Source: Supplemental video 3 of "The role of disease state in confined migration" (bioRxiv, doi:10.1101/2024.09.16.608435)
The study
The author compares how healthy and cancer cell lines migrate through narrow collagen I-coated PDMS microchannels, with no external pressure applied, looking at nuclear shape and size, repair markers, lamin A/C and cell cycle phase.

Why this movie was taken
It follows living human MDA-MB-231 breast cancer cells carrying the FUCCI cell cycle reporter in a chip with 3 µm wide channels (a companion movie uses 10 µm channels). According to the paper, red is G1, yellow is early S, green is late S/G2/M, and cells are colourless between M and G1. The red and green signals are overlaid, and the background tint changes during the movie, so red may appear orange or yellowish. Single field of widefield fluorescence; the thin horizontal lines are presumably the channels, joining open areas at left and right. Cells were imaged over 2-3 days; the frame interval is not stated and no clock is printed. Scale bar 10 µm.

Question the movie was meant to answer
Which cell cycle phases are cells in when they enter and move through 3 µm channels, and does their colour change there?

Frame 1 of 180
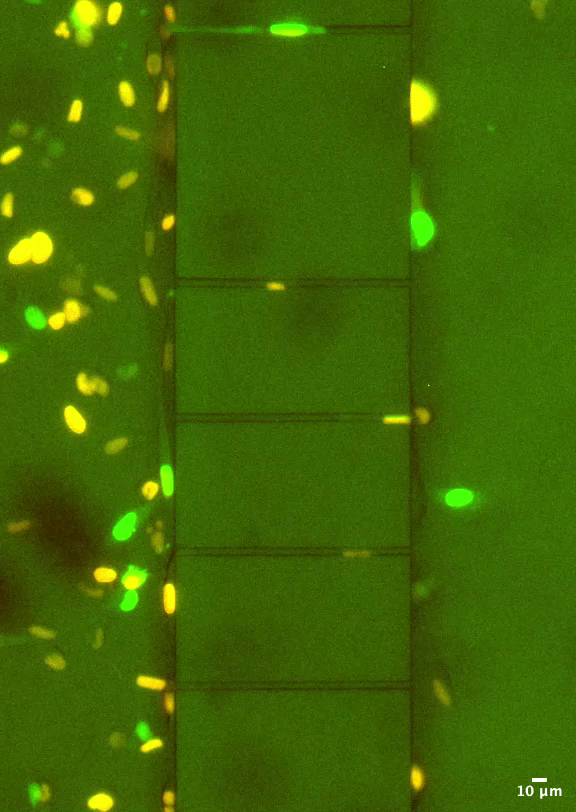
These MDA-MB-231 breast cancer cells can migrate from a crowded chamber into collagen-coated 3 µm channels without applied pressure. To pass, a cell must pull or push its nucleus, its largest and stiffest organelle, through with actomyosin force; in other systems lamin A/C limits how far the nucleus deforms. The FUCCI reporter, usually based on Cdt1 and geminin fragments degraded in alternation, tests whether cycle phase affects entry and whether the cycle advances inside.

Most of the crowded cells carry the G1 reporter, with a minority in late S/G2/M; this overlay cannot cleanly separate G1 from early S. Four of the five channels already hold a nucleus. Three have G1 or early S signal, one nearly at the far exit, while the fourth is in late S/G2/M, so neither group is excluded from confinement. These nuclei lie drawn out along the channel axis. The late S/G2/M cell also shows a long process reaching back toward the crowded chamber, outlined by faint cytoplasmic reporter. Unconfined cells show similar haze, so it need not mean nuclear rupture.

The sparse cells across the barrier, in both reporter states, have probably crossed already, but one frame shows neither their origin nor any direction of travel.

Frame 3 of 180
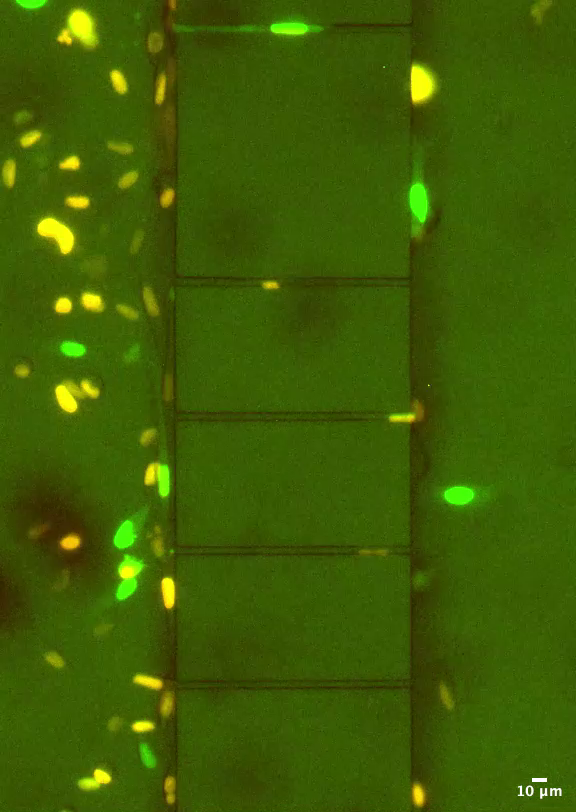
Confined cells are moving at different rates here, and FUCCI state alone does not predict which ones move. The dim G1 or early S nucleus in the fourth channel advances about 10 µm toward the sparse side, roughly its own scale of deformation-limited travel within one short interval. The nucleus below the crowded chamber's midpoint, already near its exit, gains only about 5 µm. The G1 or early S nucleus in the second channel slips a few micrometres back, and the late S/G2/M nucleus barely moves, with its rear process still reaching the entrance. That process may still be adhering and resisting forward pull, but a pause would look the same.

No new nucleus enters, and no channel nucleus clearly switches reporter; the overall tint shift rules out reading small colour differences. Unconfined cells rearrange more freely: at the exit wall, a late S/G2/M cell elongates and moves about 15 µm toward its protrusion, showing that this phase is motile outside confinement.

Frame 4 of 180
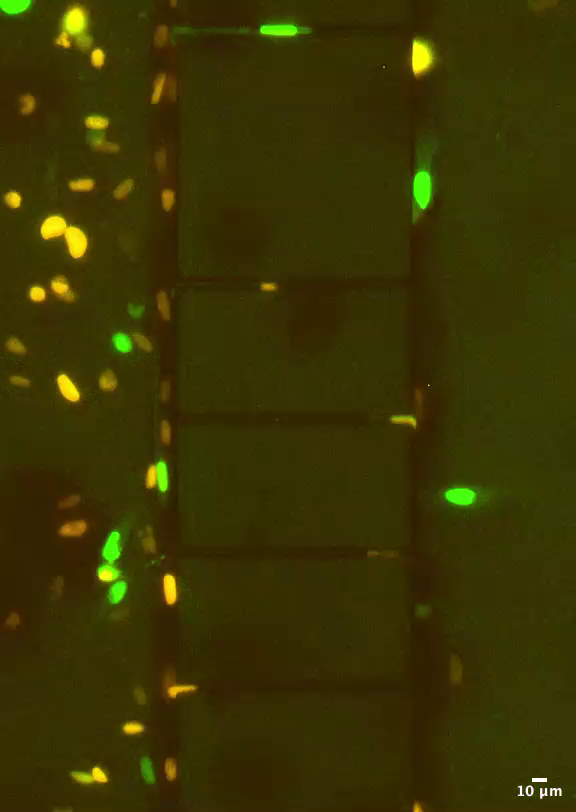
A G1 or early S cell is now threading its nucleus into the fifth channel, which was empty before. The nucleus has a narrow leading part inside the 3 µm passage and a broader rear still at the mouth, as expected when the stiff nucleus is squeezed in front first. It is probably the nucleus that lay just outside the entrance, which would mean about 20 µm of travel in one interval. Actomyosin pulling or rear contraction could drive this; the frames cannot tell which.

In the first channel, the late S/G2/M nucleus retreats about 8 µm toward the crowded chamber, along its rear process. This favours a rear that still holds and pulls over a simple pause. The dim nucleus in the fourth channel gains about 5 µm, while the one in the third stays at its exit, its tip bending around the corner as it emerges. No channel nucleus clearly switches reporter, given the renewed tint shift.

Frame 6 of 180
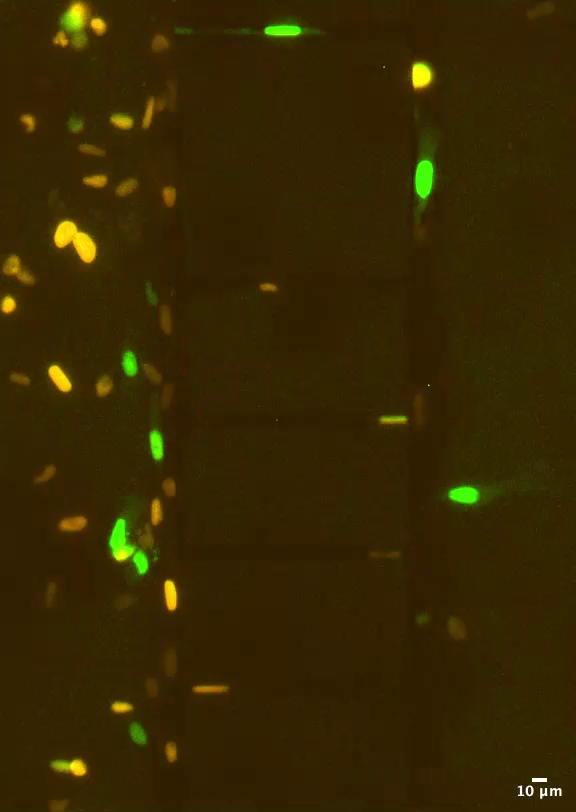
The G1 or early S cell in the fifth channel has completed nuclear entry. Its nucleus, still partly at the mouth before, now lies entirely inside as a thin rod about 25 µm long, its centre roughly 20 µm further in. Frame 5 seems to repeat frame 4, so this advance probably took one step. Once the nucleus had been squeezed to channel width, entry was probably no longer limiting.

Exit is less decisive. The third-channel nucleus has slid back about 7 µm and straightened, so its bent tip was a reversible attempt rather than steady emergence. It shows both reporters, unlike the more purely G1-like nuclei in the second and fifth channels, which fits early S; the tint change prevents calling this a new transition.

The late S/G2/M cell in the first channel regains about 3 µm and extends its leading process while its rear process persists, suggesting an unresolved tug-of-war between the two ends. The second and fourth nuclei barely move.

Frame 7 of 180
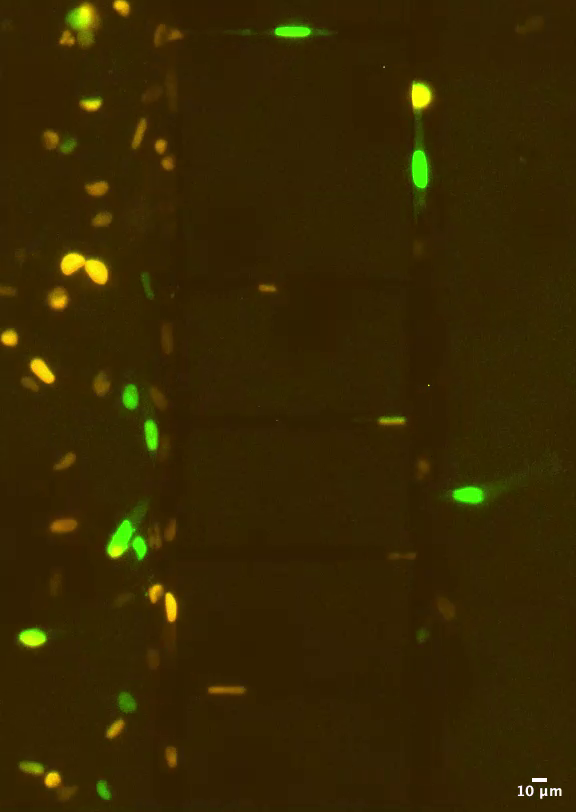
The late S/G2/M cell in the first channel now looks to be releasing its rear. The process that had reached the entrance ends roughly 30 µm short of it, while the nucleus advances about 7 µm and the leading process extends. Loss of rear adhesion followed by contraction would explain all three and supports the tug-of-war reading, although the tail may simply have thinned below detection. Late S/G2/M is therefore compatible with progress in 3 µm. Behind it, a G1 or early S nucleus tapers toward the vacated mouth but has not entered.

The fifth-channel G1 or early S nucleus gains about 11 µm, slower than at entry, without changing length. The dim fourth nucleus also gains about 11 µm and its tip reaches the exit. The second and third barely move, so cells with G1 signal still differ widely in speed: adhesion, polarity or nuclear stiffness probably matters beyond phase. No channel nucleus clearly switches reporter.

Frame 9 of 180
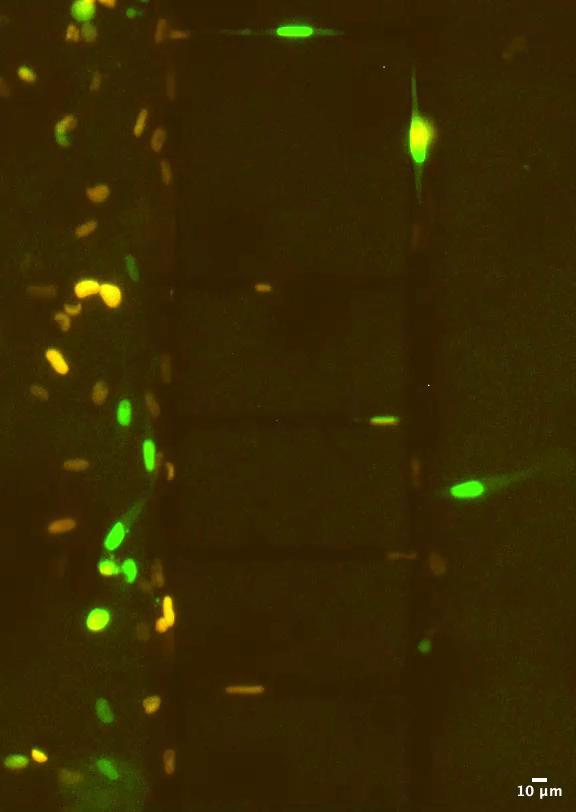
The late S/G2/M cell in the first channel has stalled rather than followed rear release with a forward surge. Its nucleus gains only 1-2 µm, its leading process lengthens by only about 3 µm, and its tail still trails without shortening. This weakens my earlier rear-release reading: retraction was at most partial. Behind it, the G1 or early S nucleus pushes a thin tip a few micrometres further into the mouth, probably the start of squeezing.

The fifth-channel G1 or early S nucleus alone makes clear progress, about 12 µm at unchanged length, close to its previous step, so it sustains travel once deformed. The second and third nuclei slip back 3-5 µm, and the fourth stays at the exit, so reaching the exit does not ensure emergence.

At the exit wall, the late S/G2/M cell and its rounded neighbour now overlap. Their merged signal therefore shows neither fusion nor a phase change. No channel nucleus clearly switches reporter.

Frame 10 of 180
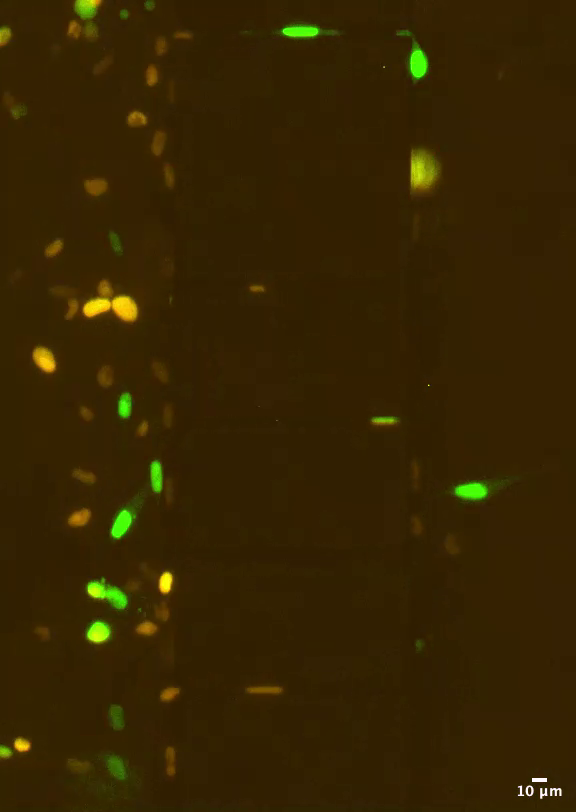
The dim G1 or early S cell in the fourth channel has probably completed its crossing. Its thin nucleus is gone from the exit, and a broader, dim nucleus lies about 20 µm along the exit wall, as expected if it relaxed elastically once released. Without intermediate frames, that link remains an inference.

The late S/G2/M cell at the exit wall crawls about 50 µm to the first channel and bends a process into its exit. This phase can therefore probe a 3 µm opening, though its nucleus remains outside. The rounded neighbour stays behind, confirming overlap rather than fusion.

Inside that channel, the late S/G2/M nucleus gains about 4 µm while its visible tail shortens, consistent with partial rear release or dimming. Behind it, the thin nucleus at the mouth now separates from the oval one, so my "tip" was probably a different cell's nucleus.

The fifth nucleus continues about 13 µm at constant length; the second slips back about 4 µm and the third holds. No channel nucleus clearly switches reporter.

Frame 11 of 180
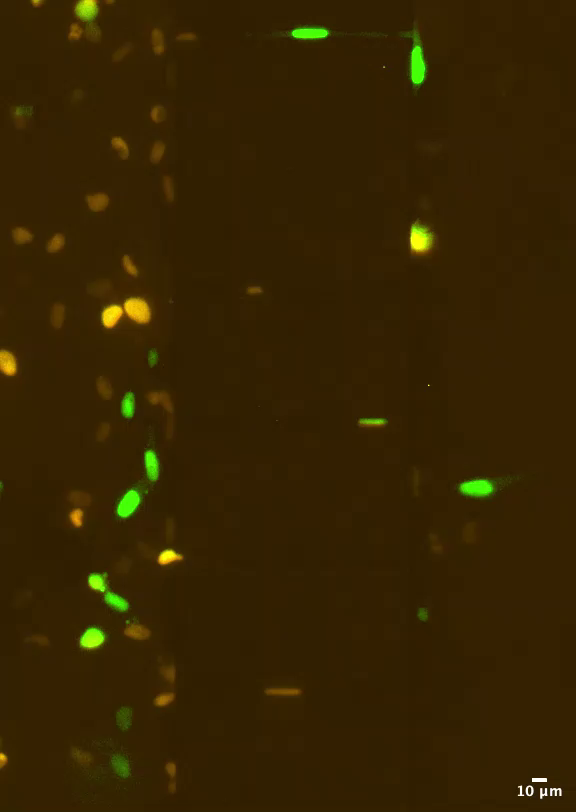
A G1 or early S cell is starting to feed its nucleus into the fourth channel, now free of its previous occupant. It has moved about 17 µm along the entry wall, and its formerly oval nucleus has turned toward the opening and pushed out a narrow beak while the bulk stays outside. Local squeezing by the channel mouth, with force from a leading protrusion or rear contraction, would explain this shape. Earlier reversals mean it may still withdraw.

The third-channel nucleus, with both reporters, slides back another 8 µm without shortening much, so confinement does not commit a cell to leaving forward. The fifth-channel G1 or early S nucleus still advances about 12 µm, and the late S/G2/M nucleus in the first gains about 6 µm. Its faint leading process now reaches close to the probing cell's process at the exit, but whether they touch cannot be resolved. No channel nucleus clearly switches reporter; the third looks slightly richer in late S/G2/M signal, but that is within the tint variation.

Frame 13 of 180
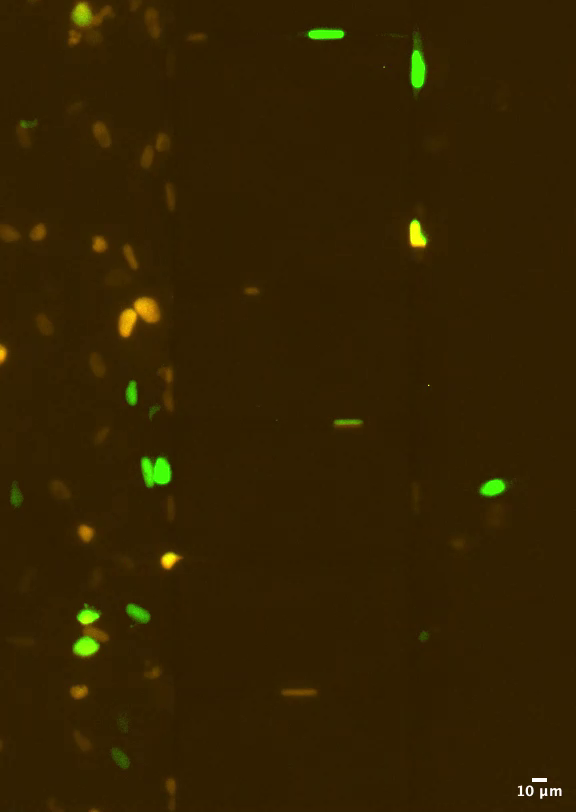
The third-channel cell, which carries both reporters, now seems to be migrating backward rather than slipping. Its nucleus retreats about 16 µm, twice its previous step, with little change in length. Sustained, faster reversal after a failed exit suggests the cell has repolarised toward the crowded chamber, although pulling by its original rear could look the same.

The late S/G2/M cell in the first channel advances about 11 µm, nearly matching the fifth-channel G1 or early S nucleus, so its earlier stall was not a fixed limit of that phase. Its tail is now barely detectable, which fits rear release, but fainter processes overall leave dimming possible. Behind it, the dim G1 or early S nucleus moves about 7 µm and now lies wholly inside.

At the fourth entrance, the nucleus keeps its beak but rounds up outside, so squeezing has stalled. The second nucleus barely moves. No channel nucleus clearly switches reporter.

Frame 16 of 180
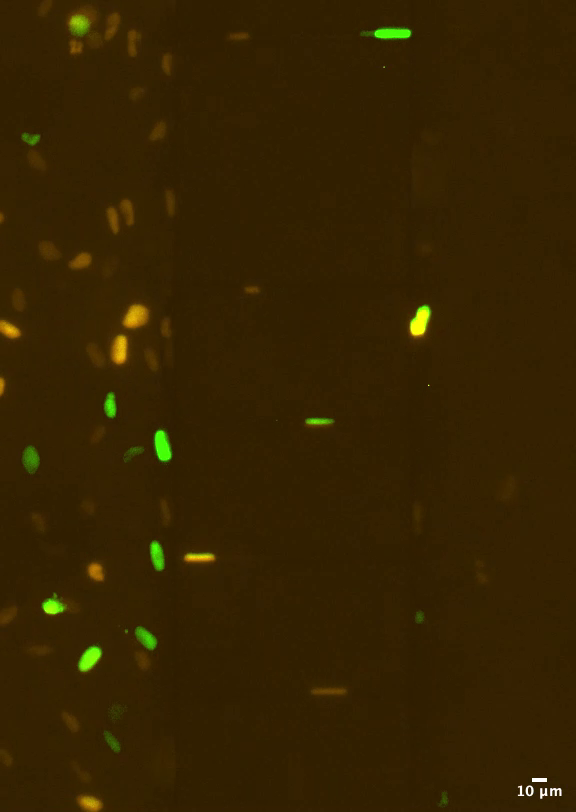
The fourth-channel cell has overcome its stalled entry: its nucleus first lengthened the beak, then was pulled or pushed fully inside as a rod about 21 µm long. Shape change at the mouth thus preceded rapid transport, as in the fifth channel earlier. It shows both reporters, consistent with early S.

The late S/G2/M cell in the first channel probably advances about 45 µm, faster in the second half, to the exit, with only a short trailing process. Completed rear release could explain this, and the dim G1 or early S nucleus behind follows by about 28 µm. However, the probing cell has left the exit wall; it may have entered instead, so identity is uncertain.

The third nucleus retreats another 19 µm, strengthening repolarisation. It looks dominated by late S/G2/M reporter, but G1 signal has fallen to about half or less in G1 nuclei generally since the first frames, and this nucleus still carries it, so no transition is shown. The fifth advances about 19 µm; the second stays put. Another late S/G2/M cell vanishes from the sparse side, through departure or reporter loss at mitotic exit.

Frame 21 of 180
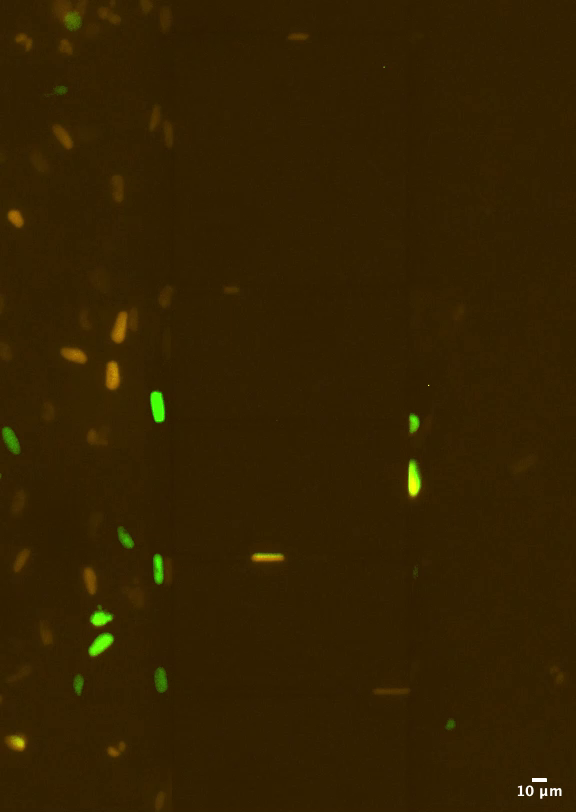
The third-channel cell has reversed again and is now emerging, so my reading of its retreat as lasting repolarisation was wrong: polarity here stays switchable. Its nucleus speeds up toward the exit, covering about 60 µm. In the overlay it now looks almost purely late S/G2/M, yet its G1 reporter is still about as strong as in the fifth channel's G1-type nucleus. It therefore leaves with both reporters, still fitting early S. The apparent switch mainly reflects G1 signal fading across the field and does not show a transition.

The first channel's late S/G2/M cell exits, and its nucleus at once becomes compact and oval, as expected from elastic recovery, before probably leaving the field. It keeps its reporter, so that phase permits full passage.

Cells with G1 signal in the first, fourth and fifth channels each advance about 40-45 µm at nearly constant nuclear length, the fifth reaching its exit. In the second, another G1 or early S nucleus entered, then apparently withdrew, while the resident slipped back about 14 µm. Late S/G2/M cells wait along the entry wall without entering.

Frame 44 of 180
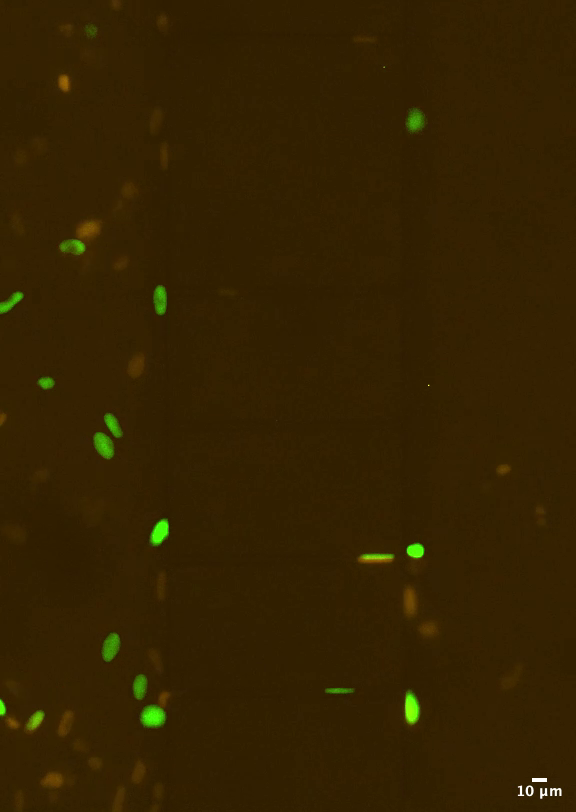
A late S/G2/M cell has now entered a 3 µm channel in view, so my note that these cells wait without entering described a delay, not a barrier. In the fifth channel, after the G1 or early S resident exits, this nucleus first pushes in a beak with its bulk still outside. It then deforms into a 20 µm rod and covers about 70 µm, followed by 40 µm at its original reporter state. Entry was probably limited by squeezing, or perhaps by the occupied channel.

The fourth-channel nucleus advances about 70 µm in bursts. Its late S/G2/M signal rises while it keeps its G1 reporter, and the ratio between them climbs by about half although it stays flat in G1-type nuclei. This makes S-phase progression inside the channel likely. The third-channel cell completes its exit with both reporters, and its late S/G2/M signal then nearly doubles outside, suggesting its S phase is also advancing.

Confinement remains reversible for cells with G1 signal: in the first channel the leader nears the exit, then slides back about 20 µm, while a follower enters and withdraws. Another briefly enters the fourth. The second-channel nucleus stays put.

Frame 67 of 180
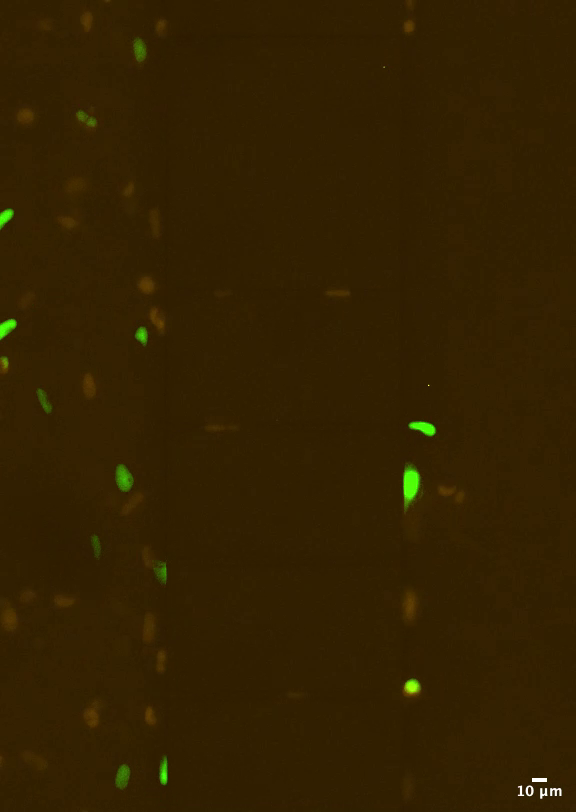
Cells in both reporter groups complete passage here. The fourth-channel nucleus bulges outside while its rear is still squeezed, then becomes compact within a few frames, consistent with elastic recovery. It keeps a G1/early S fringe beside strong late S/G2/M signal, so any S-phase progression inside was not a completed switch. The fifth channel's late S/G2/M cell advances about 20 µm, pauses at the exit, then emerges without changing reporter. The first-channel leader and a much faster follower, both with G1 signal, reach the sparse side almost together.

Traffic now also runs inward from the sparse side. A nucleus matching the follower slides about 30 µm back into the first channel, then leaves again. Another with G1 signal, which had been at the second channel's exit, enters there and reaches about 45 µm inside. From the crowded side, new G1-type nuclei get about 35 µm into the third channel and 85 µm into the fifth, although an earlier fifth-channel entrant withdrew.

A late S/G2/M nucleus stays pressed at the fourth entrance although that channel is empty, so occupancy alone does not explain delayed entry; squeezing or polarity probably matters.

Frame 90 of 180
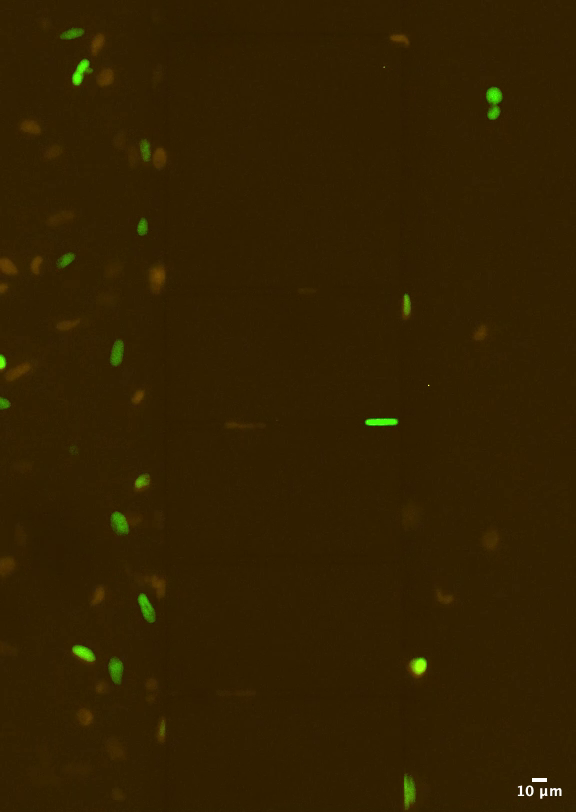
Late S/G2/M cells now join the traffic from the sparse side. One pushes a beak into the third channel's exit, deforms into a 20 µm rod and travels about 40 µm inward, then backs up about 12 µm, keeping its reporter. The G1 or early S nucleus already there advances about 30 µm, then retreats about 20 µm as the other enters. Their nuclei stay some 85 µm apart, so contact between leading processes is only a guess.

The second-channel nucleus that entered from the sparse side turns round about 55 µm inside, returns to the same opening and emerges, so this is no crossing. It gives the best evidence yet for S-phase progression inside. It shows only G1-type signal until about frame 82, then within a few frames gains strong late S/G2/M signal while still squeezed and keeping its G1 reporter. Its path and length are continuous, so a second cell is very unlikely; early S cells of this line show both reporters [PMC5997297].

A new cell with G1 signal crosses the first channel fairly steadily, about 135 µm, and bends around its exit. The fifth-channel resident probably exits and is replaced by another. The late S/G2/M nucleus at the fourth entrance withdraws, although that channel stays empty.

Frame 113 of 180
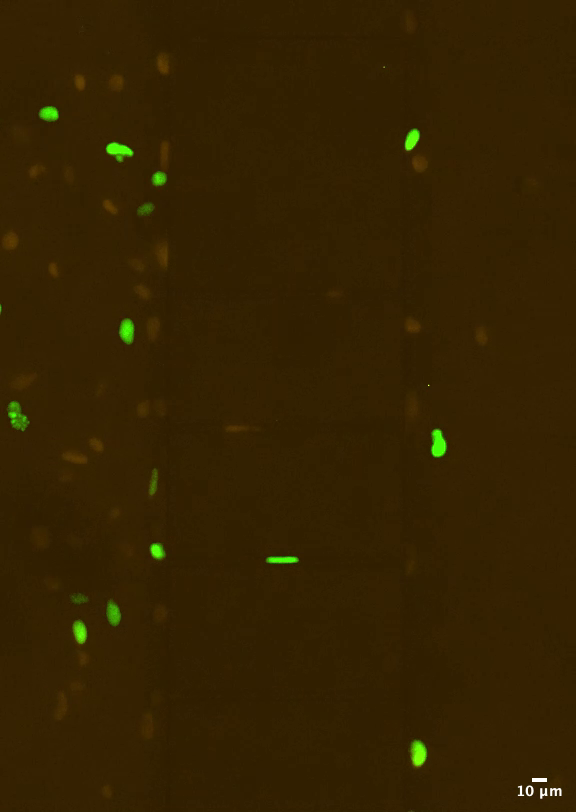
A late S/G2/M cell finally takes the empty fourth channel. Its nucleus, probably the one that had withdrawn from this mouth, becomes a 20 µm rod with a hooked rear. It then covers about 70 µm at constant length without changing reporter, slowing in the last third. Refusal was therefore temporary. A second late S/G2/M nucleus points into the mouth behind it, then rounds up outside.

The late S/G2/M cell in the third channel backs all the way out: its nucleus bulges at the opening, then turns compact and two-lobed. That channel's G1 or early S resident makes no net progress, and a G1-type follower enters and withdraws. The very dim G1-type nucleus in the fifth fades below detection mid-channel, so its fate is unknown.

On the exit wall, the cell that left the second channel with both reporters brightens about threefold in late S/G2/M signal; its G1 reporter persists but is outshone. This supports S-phase progression continuing after it left the channel, if I have tracked it correctly. In the crowded chamber, one late S/G2/M nucleus breaks into clumps, possibly death or abnormal mitosis, without evident confinement.

